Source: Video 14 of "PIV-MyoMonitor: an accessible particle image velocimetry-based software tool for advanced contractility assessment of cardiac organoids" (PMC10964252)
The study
The authors wrote software that measures motion between consecutive video frames by particle image velocimetry, and ran it on videos of human iPSC-derived heart models: single cells, monolayers, engineered tissues and organoids.

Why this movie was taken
It is probably the cardiac organoid example from the comparison of models (organoids recorded at day 30, C2N3 iPSC line). The file has no caption and the paper's video numbering is inconsistent, so it might instead belong to its drug experiment; no treatment is labelled. Right: transmitted-light video of one organoid, unstained. Left: the software's deformation velocity (µm/s) against time for the whole recording. Red circles mark peaks the software assigned to contraction, green circles those assigned to relaxation, blue circles start and end points; numbers count the peaks. A vertical green bar shows the current time. No axis values, clock or readable scale are given.

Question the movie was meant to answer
How does the organoid move over the recording, and how does that motion relate to the velocity trace as the bar passes along it?

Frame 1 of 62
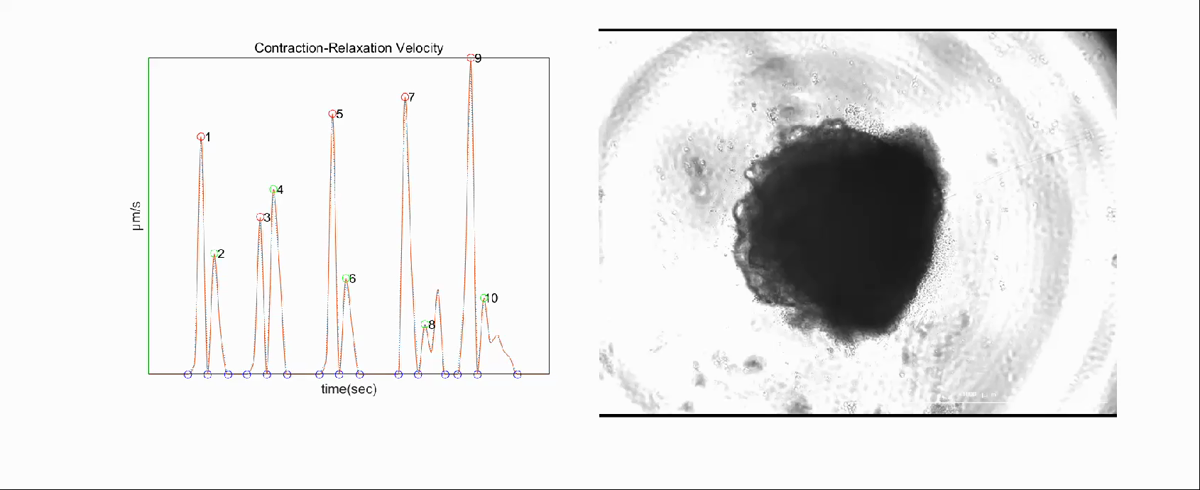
The organoid is a self-assembled ball of human iPSC-derived heart tissue, which in such cultures usually combines cardiomyocytes with non-muscle cells. Its core is too thick to pass light, so internal structure is hidden. Along one flank a thinner, scalloped rim transmits light and holds bright, rounded pockets, probably small fluid-filled cysts or blebbing surface cells; the opposite flank is smoother. Loose granules around it are probably shed cells or debris.

In cardiomyocytes generally, spontaneous depolarisation opens L-type calcium channels, calcium released from the sarcoplasmic reticulum lets myosin pull on actin, and gap junctions spread the excitation so the tissue shortens together. SERCA and the sodium-calcium exchanger then clear the calcium, and the stretched tissue recoils. Each beat should therefore give two bursts of speed, one of shortening and one of recoil.

The full trace already shows five such pairs at fairly even spacing, consistent with a spontaneous pacemaker. Contraction is usually the faster phase, as in single human iPSC-derived cardiomyocytes (PMC3984432), but the second pair reverses this, and the fourth has an extra unnumbered peak, so relaxation may be uneven or the assignment imperfect.

The time bar is at the start, on the flat baseline before the first peak. That would suggest rest, but a single frame cannot show whether the muscle is resting or partway through a beat that began before the recording, so this outline is not yet a safe reference for later shortening.

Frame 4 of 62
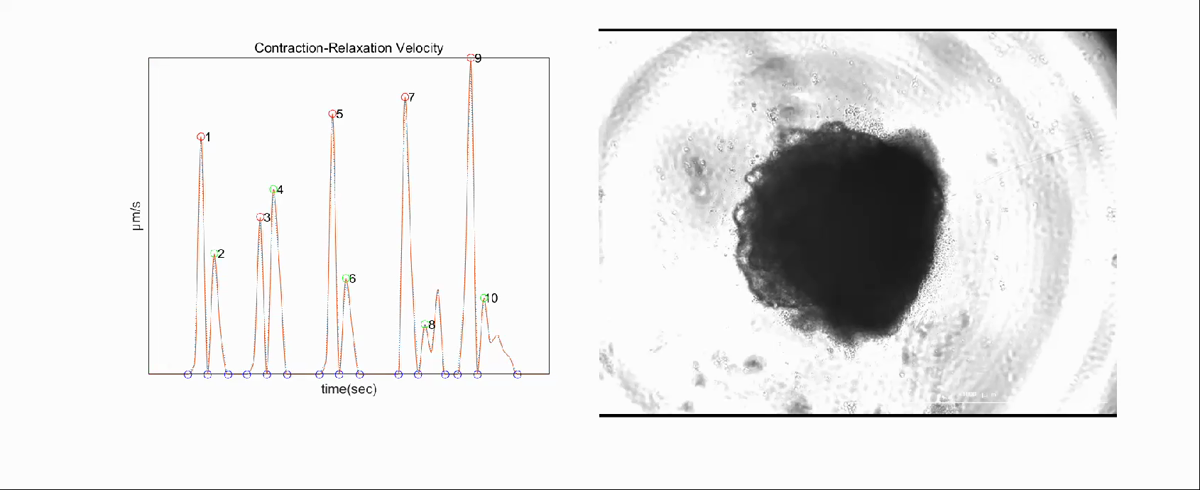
The organoid is probably still recoiling from a contraction that began before the recording, with cross-bridges letting go and deformed tissue settling. Frame 2 only repeats frame 1; by frame 3 the rim pockets, upper edge, smoother flank and lower tip have all moved toward the lower tip and away from the scalloped side, by about 1% of the organoid's width, and by frame 4 they move about a third as far again, now almost purely toward the lower tip. Nearby debris stays put, so the tissue moves rather than the field, and the slowing is what an elastic return would give.

The trace registers none of this. The bar cannot be made out in frame 4, but its earlier pace puts it on the flat baseline before peak 1. Either the software ignores motion it cannot pair into a whole beat, or it discards slow motion.

The trace's zero therefore does not mean stillness, and the organoid was not at rest when the movie opened. Calcium and voltage are not measured here, so release of cross-bridges is inferred from movement alone.

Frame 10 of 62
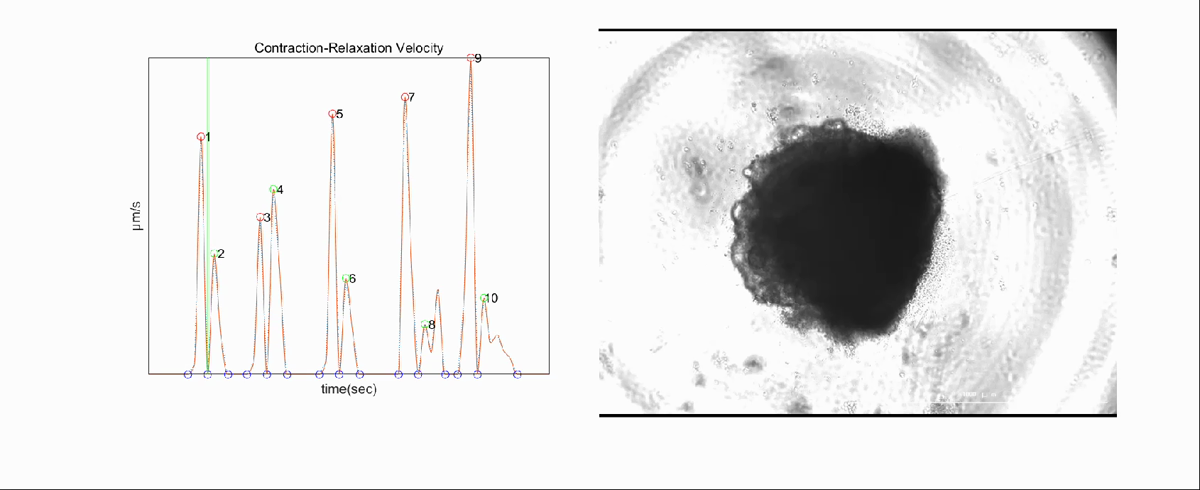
The organoid creeps toward its most relaxed position, then makes its first clear beat. Up to frame 9 it still settles toward the lower tip in ever smaller steps, then moves by frame 10 by about 2% of its width: the scalloped rim, smoother flank and lower tip all shift toward the scalloped side, and the whole body swings toward the upper edge with a slight turn. A paler band opens between rim and core.

Both flanks move the same way by similar amounts, and shift plus turn account for nearly nine tenths of the motion, so this is mainly bodily displacement, with only a little deformation: the body lengthens by roughly 1.5% from lower tip to upper edge. Muscle shortening unevenly probably levers or tilts the loosely held organoid. In single iPSC-derived cardiomyocytes, too, contraction pushes some areas away from the beating focus (PMC3984432). Where the muscle lies cannot be told from this.

The bar reaches peak 1 in frame 9 and the following trough in frame 10, which fits if each velocity value describes the step to the next frame.

The earlier slow movement ran opposite to this stroke, so it was recoil rather than the start of this beat.

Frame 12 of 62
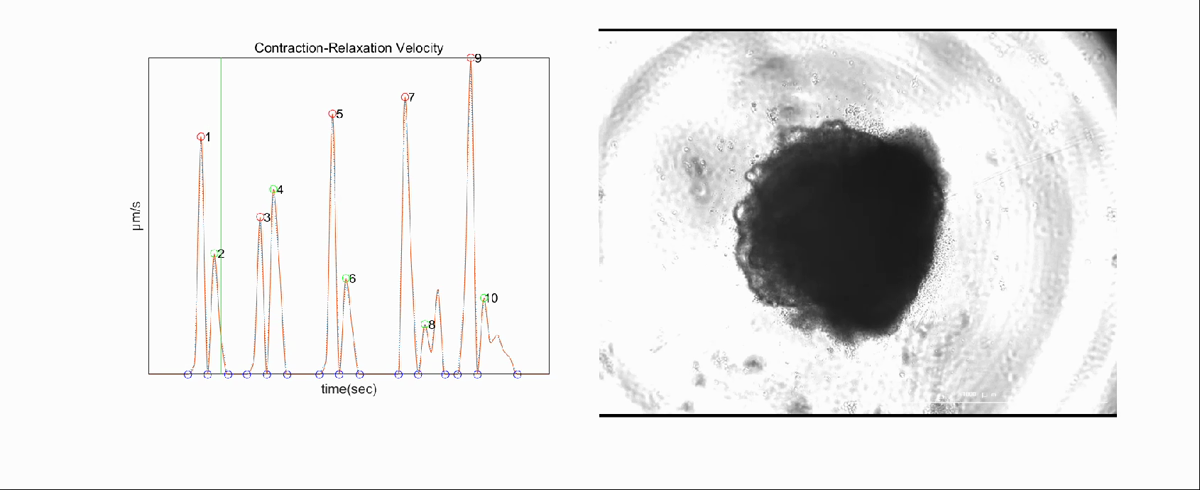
The organoid begins to relax, unwinding the sideways part of its stroke first. By frame 12 the scalloped rim, smoother flank and lower tip have shifted back away from the scalloped side by about 1% of the organoid's width, and the paler band has narrowed, while the upper edge and the upper corner of the smoother flank stay raised. The return therefore does not simply retrace the stroke, which suggests that regions let go at different times or that the tilted body settles more slowly than the muscle relaxes.

Frame 11 is a repeat of frame 10, so there is no evidence of a held contraction. Calcium is probably being cleared and myosin letting go, but how long the tissue stayed shortened cannot be read here.

The bar stands at peak 2 in frame 11 and on its falling side in frame 12. The trough between peaks 1 and 2 corresponds to the repeated image, not to a mechanical pause. Peak 2 is about half of peak 1, and the measured recoil step is also about half the stroke, so recoil is slower; the remaining slope predicts a little more.

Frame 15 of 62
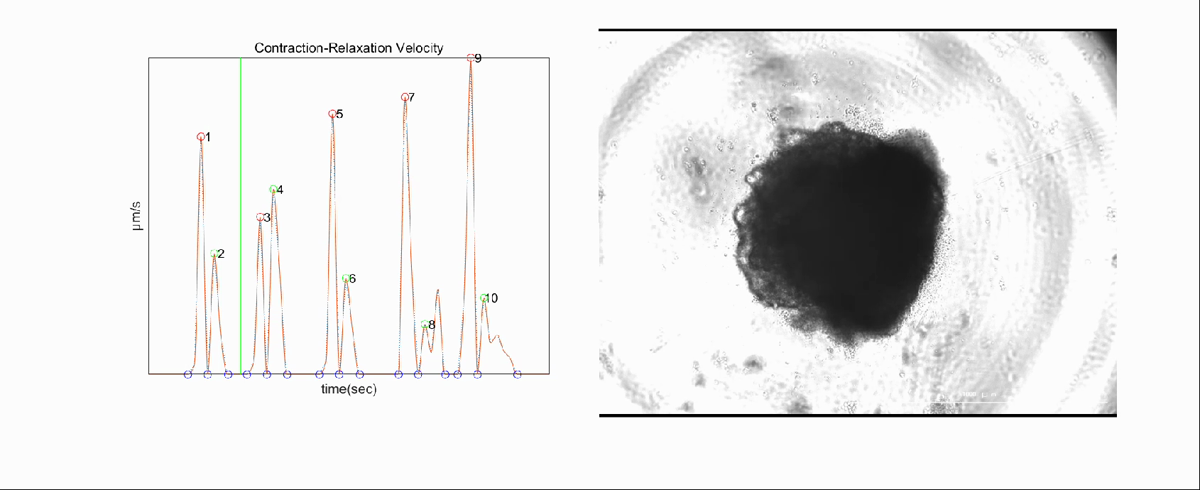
The organoid keeps relaxing and does not reach rest. After its sideways return it settles toward the lower tip, by about 0.6% of its width at frame 13 and about half as much again by frame 15 (frame 14 is a repeat), with the rim pockets, both flanks and the lower tip all taking part and nearby debris still. The steady slowing looks like viscous or gravitational settling of a tilted body after most cross-bridges have detached, though residual active tension fading slowly would look the same.

The first of these steps is the remainder predicted from the falling side of peak 2. The bar then reaches the end of the relaxation burst and the flat baseline while the organoid is still moving, so zero velocity again misses slow relaxation.

In spontaneously beating iPSC-derived cardiomyocytes generally, membrane voltage drifts back toward threshold between beats; that would be invisible in transmitted light. The trace marks the second contraction starting just ahead, so the next beat will probably arrive before settling is complete.

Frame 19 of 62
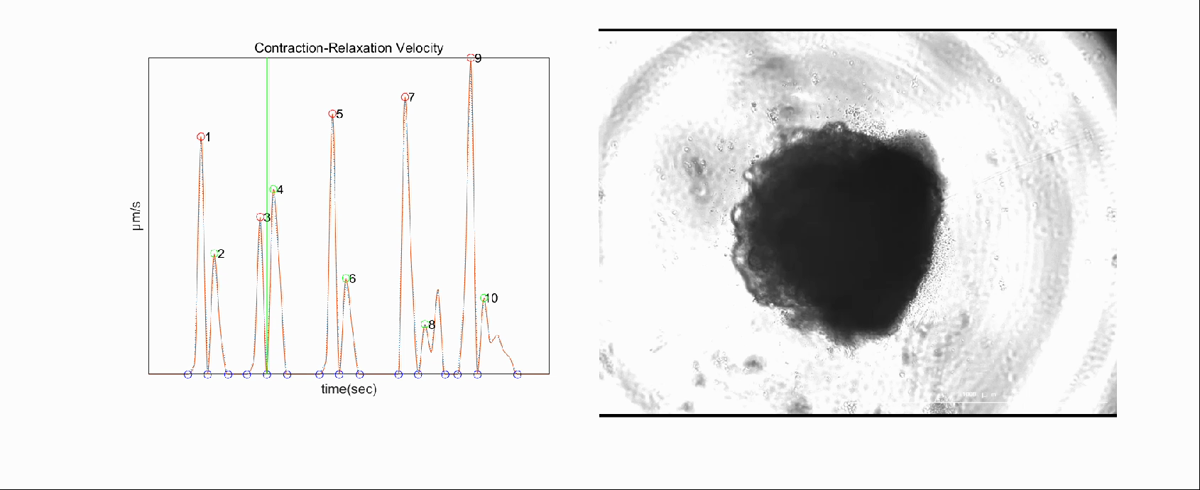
The organoid starts its second beat while the last of its slow settling is fading. It creeps a little further toward the lower tip up to frame 18 (frame 16 is a repeat), then by frame 19 the scalloped rim, smoother flank and lower tip all shift toward the scalloped side by about 1% of the organoid's width. The paler band reopens and the darkest part of the core shrinks by nearly 2%, so some internal shortening or tilt accompanies the shift.

Unlike beat 1, the upper edge hardly rises. The same stroke has probably been caught earlier, with its sideways part done and its swing toward the upper edge not yet made. That would be consistent with one sequence of shortening each beat, sampled at a different moment.

The step comes nine frames after that of beat 1, which fits a spontaneous pacemaker reaching threshold again; the electrical event itself is not seen.

The bar is on peak 3 in frame 18 and in the trough in frame 19, supporting the next-step reading. Peak 3 is about two-thirds of peak 1, which an incompletely sampled stroke explains more simply than weaker muscle after a short rest.

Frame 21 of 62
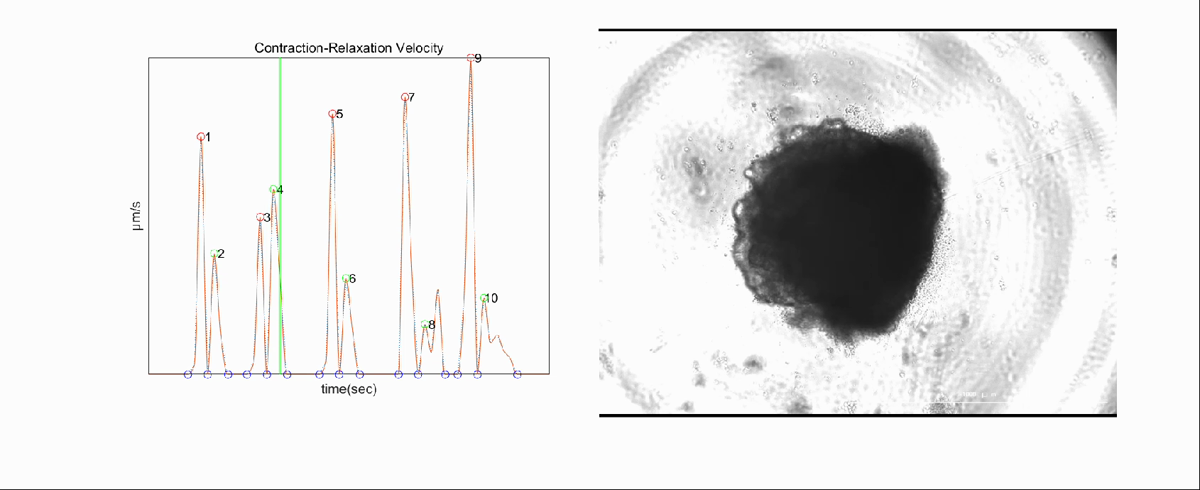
The organoid completes its second contraction rather than recoiling. Frame 20 repeats frame 19, so nothing is held; by frame 21 the body swings toward the upper edge by about 1.5% of its width, most at the upper corner of the smoother flank and least along the lower smoother flank, while the rim pockets ease slightly back toward the core. Debris stays put, so the tissue is pivoting or tilting and stretching toward the upper edge.

Added to the sideways shift at frame 19, this step gives nearly the same total displacement as beat 1's single stroke. Beat 2 is therefore the same movement sampled in two halves, sideways first and upward second. This order could mean that one region shortens before another, or that tension builds before the loosely held body swings over.

The bar is on peak 4 in frame 20 and its falling side in frame 21. The software labels peak 4 relaxation, but the step it describes is contraction. Peak 4 exceeding peak 3 is therefore no sign of fast muscle relaxation.

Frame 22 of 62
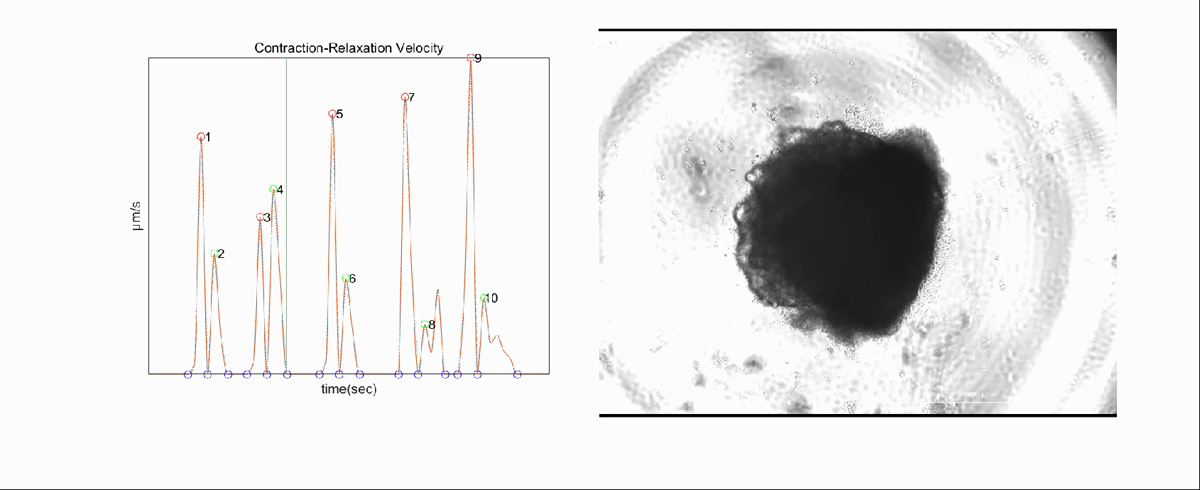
The organoid now begins its second recoil, directly from the contracted position. By frame 22 the scalloped rim, smoother flank and lower tip shift back away from the scalloped side and toward the lower tip, by about 1.2% of the organoid's width; the rim pockets move most, the lower tip about half as far, and the paler band narrows. Nearby debris is still. Cross-bridges are probably detaching as calcium falls, letting the deformed and tilted body swing back.

The upper edge reverses the rise of the previous step, as expected if that rise was the second half of contraction. Most of the motion is shift and rotation of the whole organoid, with slight uneven deformation on top, so it reports the release of tension more than the length of any one muscle region. Sideways and downward return occur together here, whereas after beat 1 the sideways return came first.

The bar has moved from the falling side of peak 4 to the baseline. On the next-step reading, that falling side contains this first and fastest recoil step, so the software has merged the end of contraction and the start of relaxation into one burst.

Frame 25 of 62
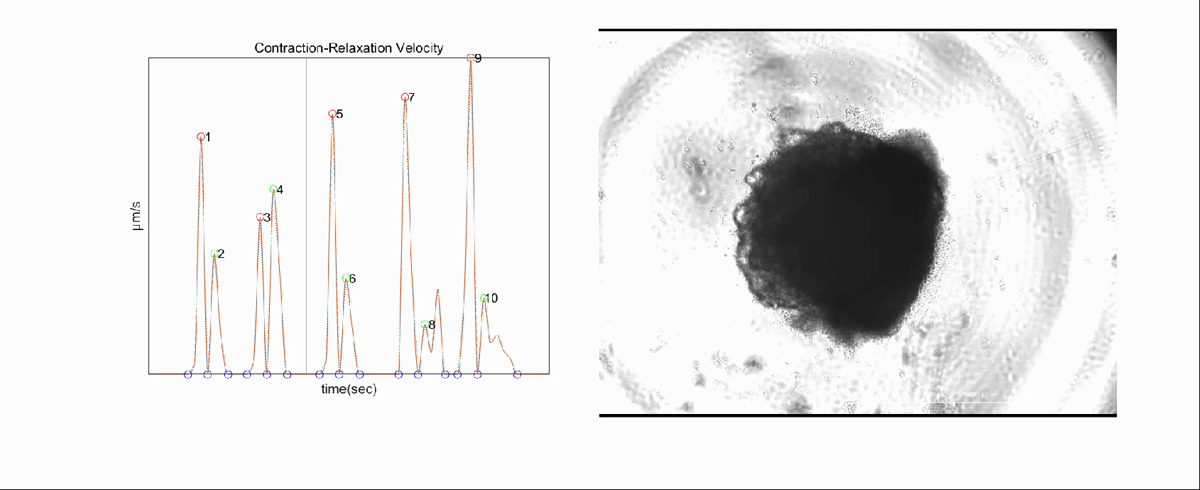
The organoid goes on relaxing slowly between its second and third beats. Frame 23 is a repeat, but by frames 24 and 25 the rim pockets, upper edge, both flanks and lower tip settle toward the lower tip by about 0.4% and then 0.3% of the organoid's width, most at the upper corner of the smoother flank. The same slow settling followed beat 1, so it is a regular last phase of relaxation, probably the tilted body sinking back or strained tissue creeping after most cross-bridges have let go.

The bar lies on flat baseline throughout, so the software discards this motion. The flat stretch on the trace is thus not the organoid's rest time: it began while relaxation was still under way.

Cytosolic calcium is probably low now, while SERCA refills the sarcoplasmic reticulum and pacemaking cells drift back toward threshold; none of this is visible here. Peak 5 ahead is much taller than peak 3, but beat 2's stroke was split between two steps, so that difference gives no evidence for stores recovering with longer rest.

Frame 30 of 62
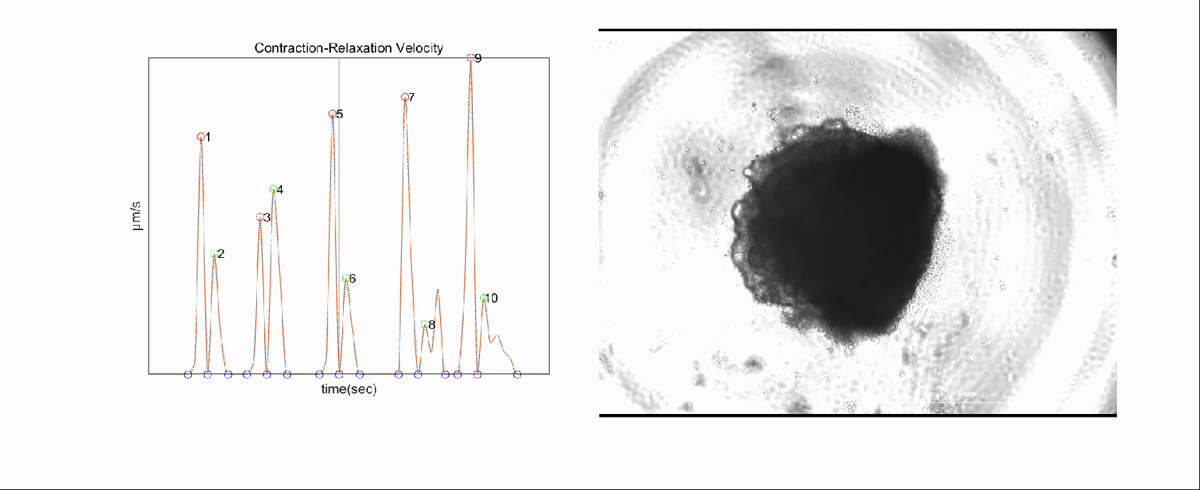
The organoid makes its third beat after its slow settling has almost faded. The downward creep shrinks to a trace by frame 29 (frames 26 and 28 repeat their predecessors), then by frame 30 the scalloped rim, smoother flank and lower tip all shift toward the scalloped side and the whole body swings toward the upper edge, about 2.4% of its width in one step. The paler band reopens and debris stays put. Sideways and upward parts fall in one step, as in beat 1. As before, whole-body shift and turn make up about nine tenths of it, so tilting or levering dominates over change of shape.

This stroke starts eleven frames after the start of beat 2, against nine before it. Because the recording repeats about every third image, these gaps are seven and six distinct images, so they differ by no more than the sampling and do not show an irregular pacemaker. Peak 5 exceeds peak 3 because the stroke was caught whole; total displacement differs little between the three beats.

The bar is on peak 5 in frame 29 and in the trough in frame 30, so the next-step reading holds again.

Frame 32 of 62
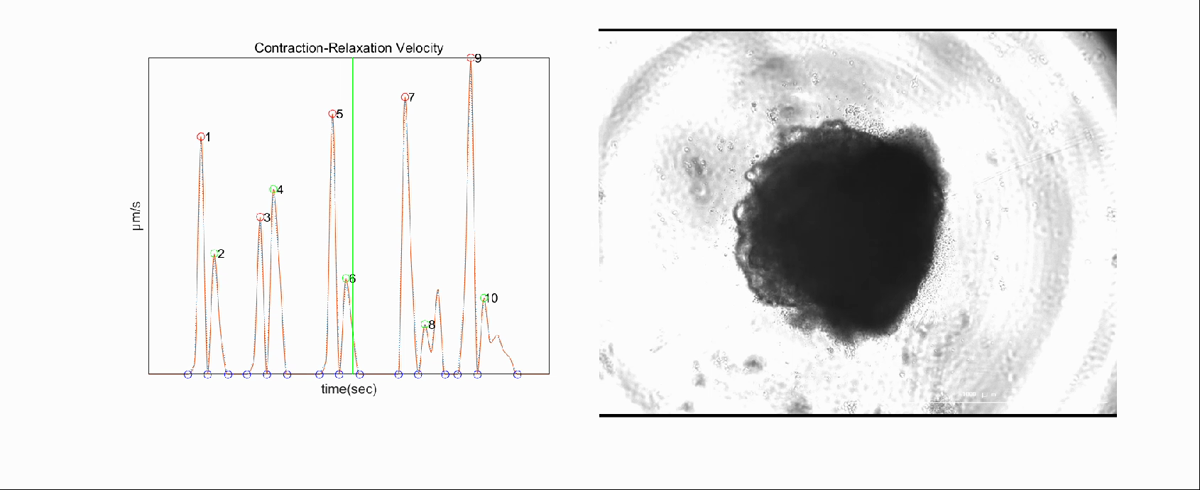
The organoid begins its third recoil by unwinding the sideways part of the stroke, probably as calcium is cleared and cross-bridges let go. Frame 31 only repeats frame 30, so no hold is shown. By frame 32 the scalloped rim with its pockets, the smoother flank and the lower tip shift away from the scalloped side by about 1% of the organoid's width, and the paler band narrows. The upper edge and upper corner of the smoother flank stay nearly as high as before. This matches beat 1: when a beat's stroke is caught in one step, its return is seen sideways first, with the settling toward the lower tip still to come.

The body therefore travels a loop rather than back along the same line, which fits regions releasing at different times or slow settling of a tilted body.

Peak 6 is little more than a third of peak 5, and the measured step is nearly half of the stroke, so recoil is the slower phase here. Comparing it with peak 4 is misleading, because peak 4 covered contraction. The bar moves from peak 6 in frame 31 to its falling side in frame 32, so a smaller step should follow.

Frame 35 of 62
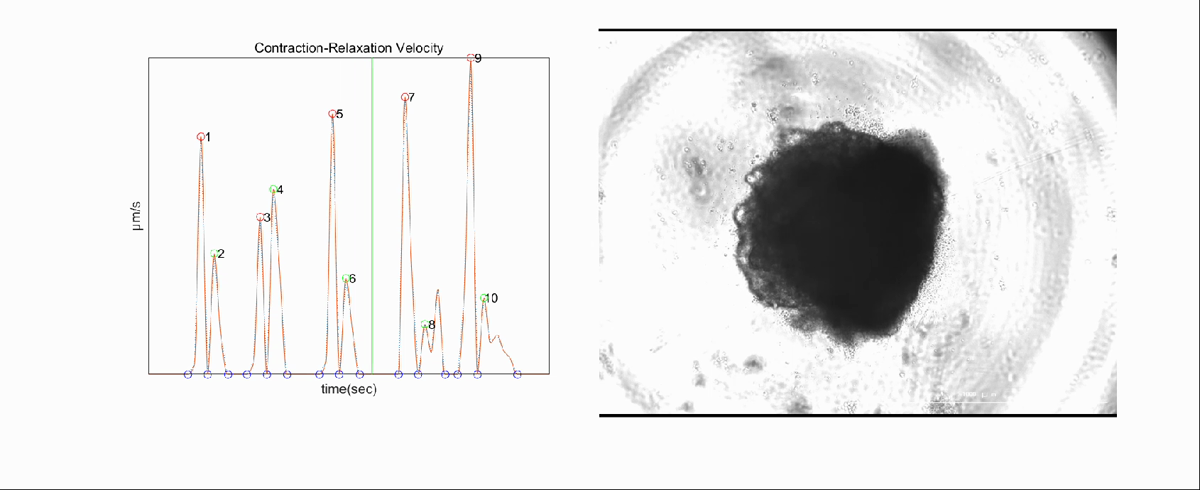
The organoid passes from recoil into slow settling before beat 4. By frame 33 all its landmarks move toward the lower tip by about 0.6% of the organoid's width, the smaller step predicted from the falling side of peak 6; frame 34 is a repeat, and by frame 35 they creep about half as far again. Most cross-bridges have probably detached, leaving the tilted body and strained tissue to settle while pacemaking cells drift toward threshold. The bar runs from the end of that burst onto the flat baseline, which again hides the continuing creep.

This is the third time the same decelerating settling has followed a beat, so the organoid's mechanical relaxation outlasts the burst the software assigns to it.

Peak 7 lies about as far after peak 5 as peak 5 does after peak 3, so the step it describes should appear near frame 41. Its height is also similar. However, peak 9, the tallest, follows the shortest flat stretch, so rest length does not set peak height; whether a stroke is caught whole or in parts probably matters more.

